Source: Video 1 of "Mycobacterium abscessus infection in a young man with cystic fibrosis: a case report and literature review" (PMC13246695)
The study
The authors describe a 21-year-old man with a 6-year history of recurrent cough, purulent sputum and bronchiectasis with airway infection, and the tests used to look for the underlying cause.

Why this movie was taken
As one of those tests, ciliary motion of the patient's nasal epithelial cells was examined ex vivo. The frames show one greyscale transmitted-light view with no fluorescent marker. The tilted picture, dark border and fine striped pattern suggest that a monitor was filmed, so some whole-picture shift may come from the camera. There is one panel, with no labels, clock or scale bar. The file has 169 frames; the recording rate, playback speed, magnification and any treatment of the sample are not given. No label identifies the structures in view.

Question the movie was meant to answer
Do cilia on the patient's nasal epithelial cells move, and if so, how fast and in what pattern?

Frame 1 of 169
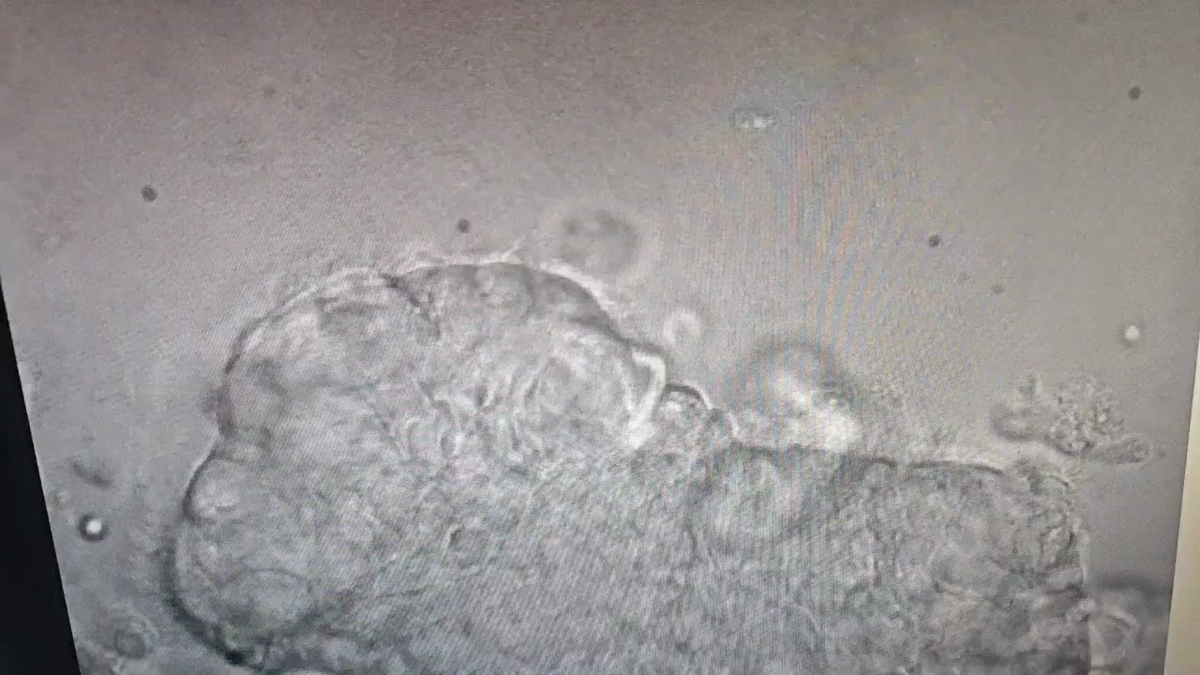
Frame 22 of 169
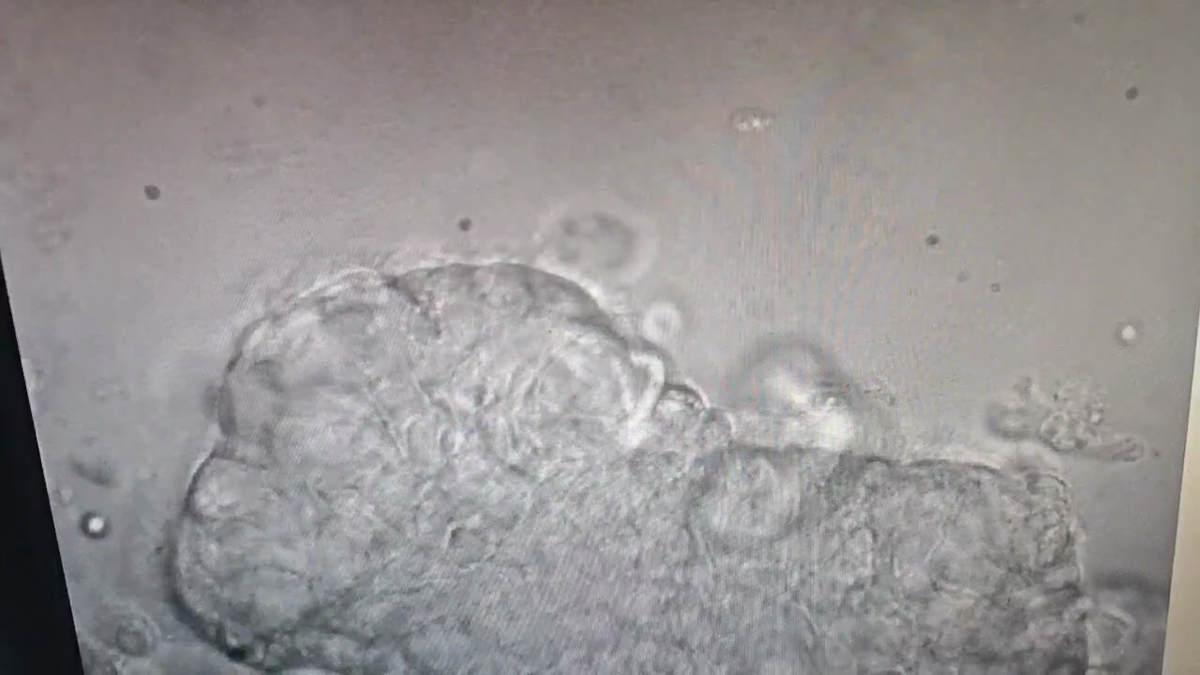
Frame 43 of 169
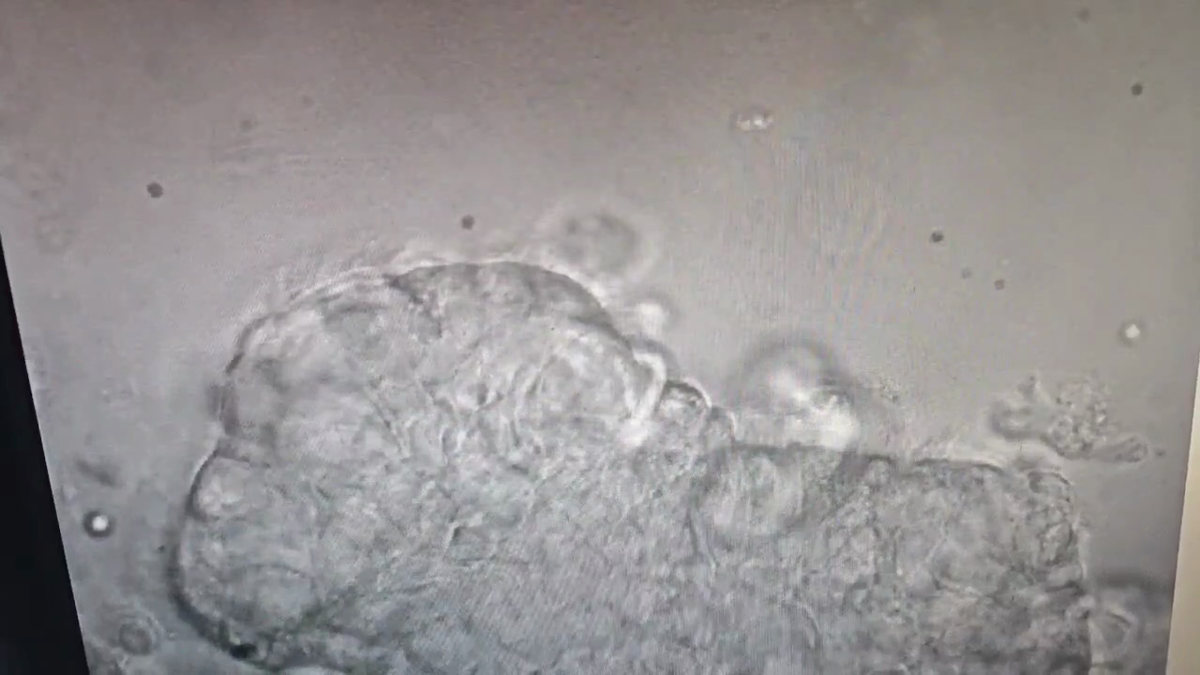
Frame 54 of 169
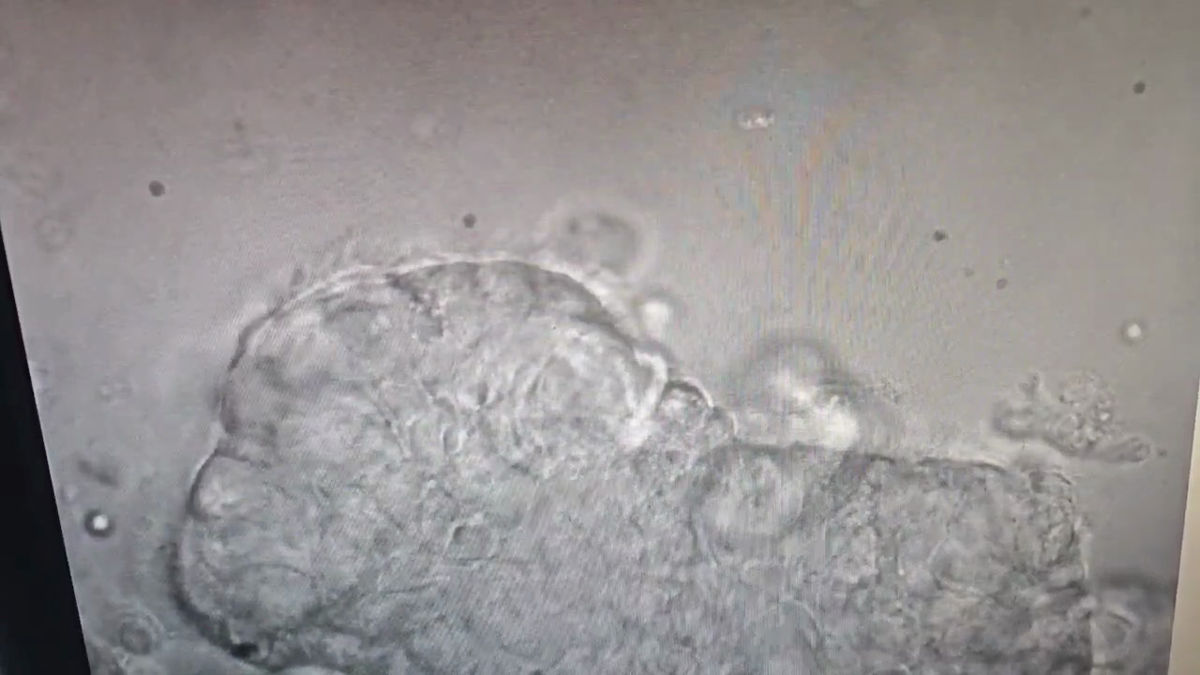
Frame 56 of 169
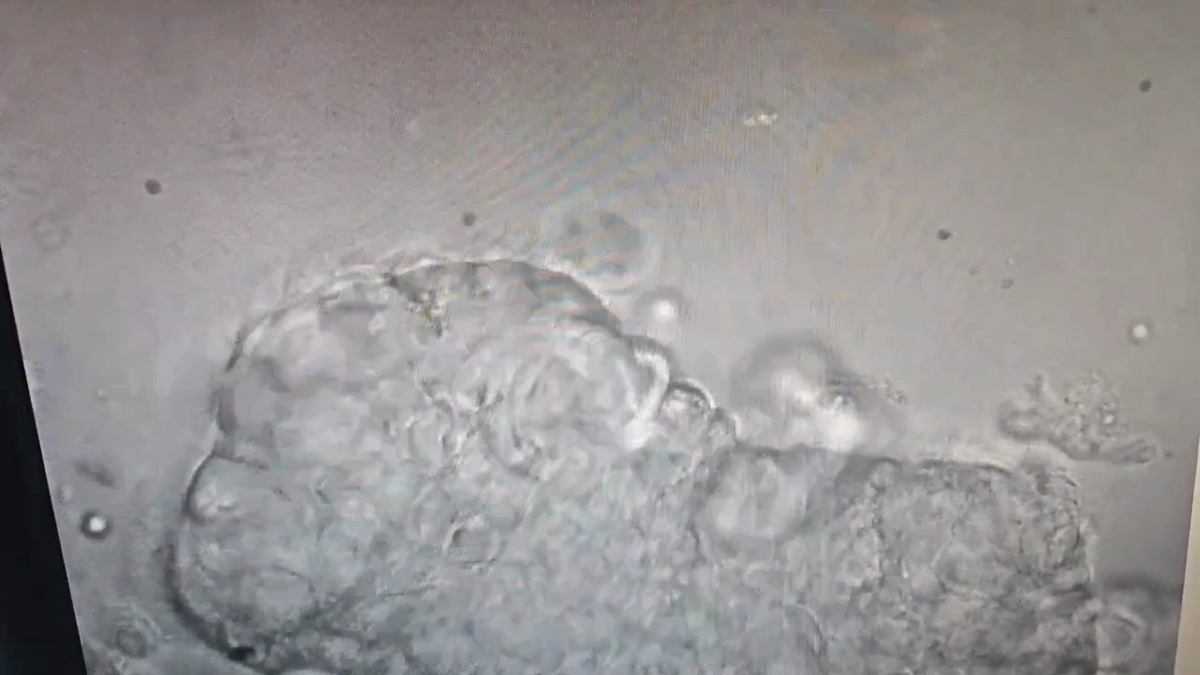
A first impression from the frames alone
Surface currents on opposite slopes seem to converge on the crest. Seen: on the shoulder side, tracers pass close to the surface from shoulder to crest and return higher up. On the slope toward the shelf, the small round body approaches the flank (about frames 1-46), rises slightly along it, leaves on a higher path (about 54-77), then creeps back on a lower one. Flow near that slope therefore also runs toward the crest, in the opposite sense. Established: neighbouring airway multiciliated cells normally share a beat direction along the tissue plane. Inference: one direction kept over the dome should carry fluid down the far slope, so either cilia on the two slopes push toward each other, the strip has folded so that a once uniform direction now converges, or one ciliated side drives a passive counter-eddy. Only the first would raise a question of ciliary misorientation. The far side rests on one tracer that also changes depth.

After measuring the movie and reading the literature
Cilia on both slopes lean one way
One small body really does loop beside the far slope of this clump of nasal cells, but mostly past the beating cilia, and the cilia in view lean the same way on both slopes, so the film does not show that the slopes push toward each other, though it cannot rule it out.

The first reader saw tracers move toward the crest of a nasal epithelial clump on both slopes and asked whether its cilia push against each other. What decides this, the power stroke, cannot be read: the filmed monitor refreshes only about every fourth frame. There is one film, one clump and one tracer on the far slope, and no arrest control.

With camera and tissue motion removed, the tracer movements are mostly real. On the shoulder, two of two tracked tracers fit an eddy: a dark particle comes down and turns toward the crest, and a pale body travels back at height, sinks and turns. The dark particle is followed well only down to about 55-60 px from the surface, so flow right at the cilia is not shown.

On the far side one body drifts 33 px toward the dome, pauses, leaves at 1.9 px per frame, then creeps back at 0.21 px per frame. Two of its three moving legs run toward the crest. But it goes in and out of focus, and its return lies beside a stretch of surface where activity is at background. One tracer moving in depth, mostly past the cilia, is not evidence of a surface current.

The visible cilia give a second, partial test. Their streaks lean toward the shelf by about 48 degrees on the shoulder and 51 on the far slope, in 39 of 39 refreshed frames on each, with several times the signal of the background. Background bands can also hold a steady sign, usually the opposite one and more weakly, so sign counts alone would mislead. That the lean shows the downstream direction is inferred.

Evidence against a shared direction must be stated. A 2D flow model with one-way beating gives the departure but not the approach or return. Converging beating gives those two but not the departure. A weak slow-motion correlation on the far slope also pointed toward the crest at one height. I therefore hold one shared direction with three-dimensional return flow at only about 50%, out-of-plane cilia or drift at 25%, and converging cilia at 15%.

The paper reports only normal beat frequency and pattern; Figure 1J,K are stills of this view. Bead flow along nasal brush edges is known (PMC5510807), as are swirls in cultures and models. What remains is one loop of one body, of low interest. Many beads at known depth and a true high-speed recording would settle it.

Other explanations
1. Out-of-plane cilia, or slow drift, make the toward-crest legs: about 25%. For: depth change; return of 0.2-0.3 px/frame is only 2-3 times the 0.1 px/frame speck drift. A model with the far flank (s=520-640) driving toward the crest gives outward flow on the upper probes and a weak inward return, but wrong for the approach; with obstacles the inward return is weak or absent. Against: no beating seen there; drift cannot give the 43 px departure.

2. Cilia on the two slopes push toward each other: about 15%. For: 2 of 3 legs run toward the crest, and a converging 2D model matches those (cosines 0.94-1.0). Against: it has the wrong direction for the fastest leg (-0.82 to -0.98); the lean does not reverse on the far slope; the return is over a non-beating stretch. Only stroke reading would exclude it.

3. A folded strip in which one uniform direction has become convergent: about 5%. Against: lean keeps one sense from s=60 to 510.

4. Camera or codec artefact: about 5%. Quality changes at about frames 54-56 and 99-102, the first near the start of departure. Against: displacement continues smoothly to about frame 76 and is the same relative to tissue and specks.

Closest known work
Nearest: PMC5510807 (opened, passages read): human nasal brush edges, high-speed video, micro-bead tracking; beads run essentially parallel to the ciliated edge. Same sample type and tracer logic. Differs: added beads, 358 frames/s, 195 beads on 24 edges, intact edges; the passages read do not treat a curved clump or a loop past the last cilia. What is left as new is only one loop of one body beside one clump, with no mechanism shown.

PMC5799192 (opened, passages read): human bronchial cultures; swirls from circular ordering of beat direction, beads immobile where ciliated cells are lacking. Differs: flat cultures from above.

PMC12779159 (opened, passages read): 3D simulations; swirls near clusters of cilia, particles lifted out of plane. Differs: simulation only, flat tissue.

PMC7242329 and PMC5510810: only the openings in search results were seen, not opened.

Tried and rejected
- Beat or wave direction from kymographs and lagged correlations: picture refreshes only about every 4 frames, so phase is aliased; no direction claimed.
- Slow transport of surface material on the far slope: at 16-24 px the asymmetry was negative (toward the crest; -0.06 to -0.17 at s=360-510), which is against my reading, but correlations were weak (0.08-0.2 at the displaced peaks), the window includes the looping body's edge, and other heights give mixed or near-zero values. Inconclusive.
- Automatic search found no second freely moving tracer on the far slope; it did recover the dark particle and pale body.
- 2D Stokes models (one-way, converging, left-only, shelf-opposed, far-flank-opposed, with and without obstacles): none fits every leg. Predictions for the shoulder tracers at height depend on the assumed box, so they were not used.
- Sign agreement of tilt over frames as a test by itself: control bands can also be near-constant in sign, so energy and coherence were added.
- Shelf tilt is near zero to slightly positive (-4 deg, 17/39; +14 deg, 39/39); the concave corner was not used.

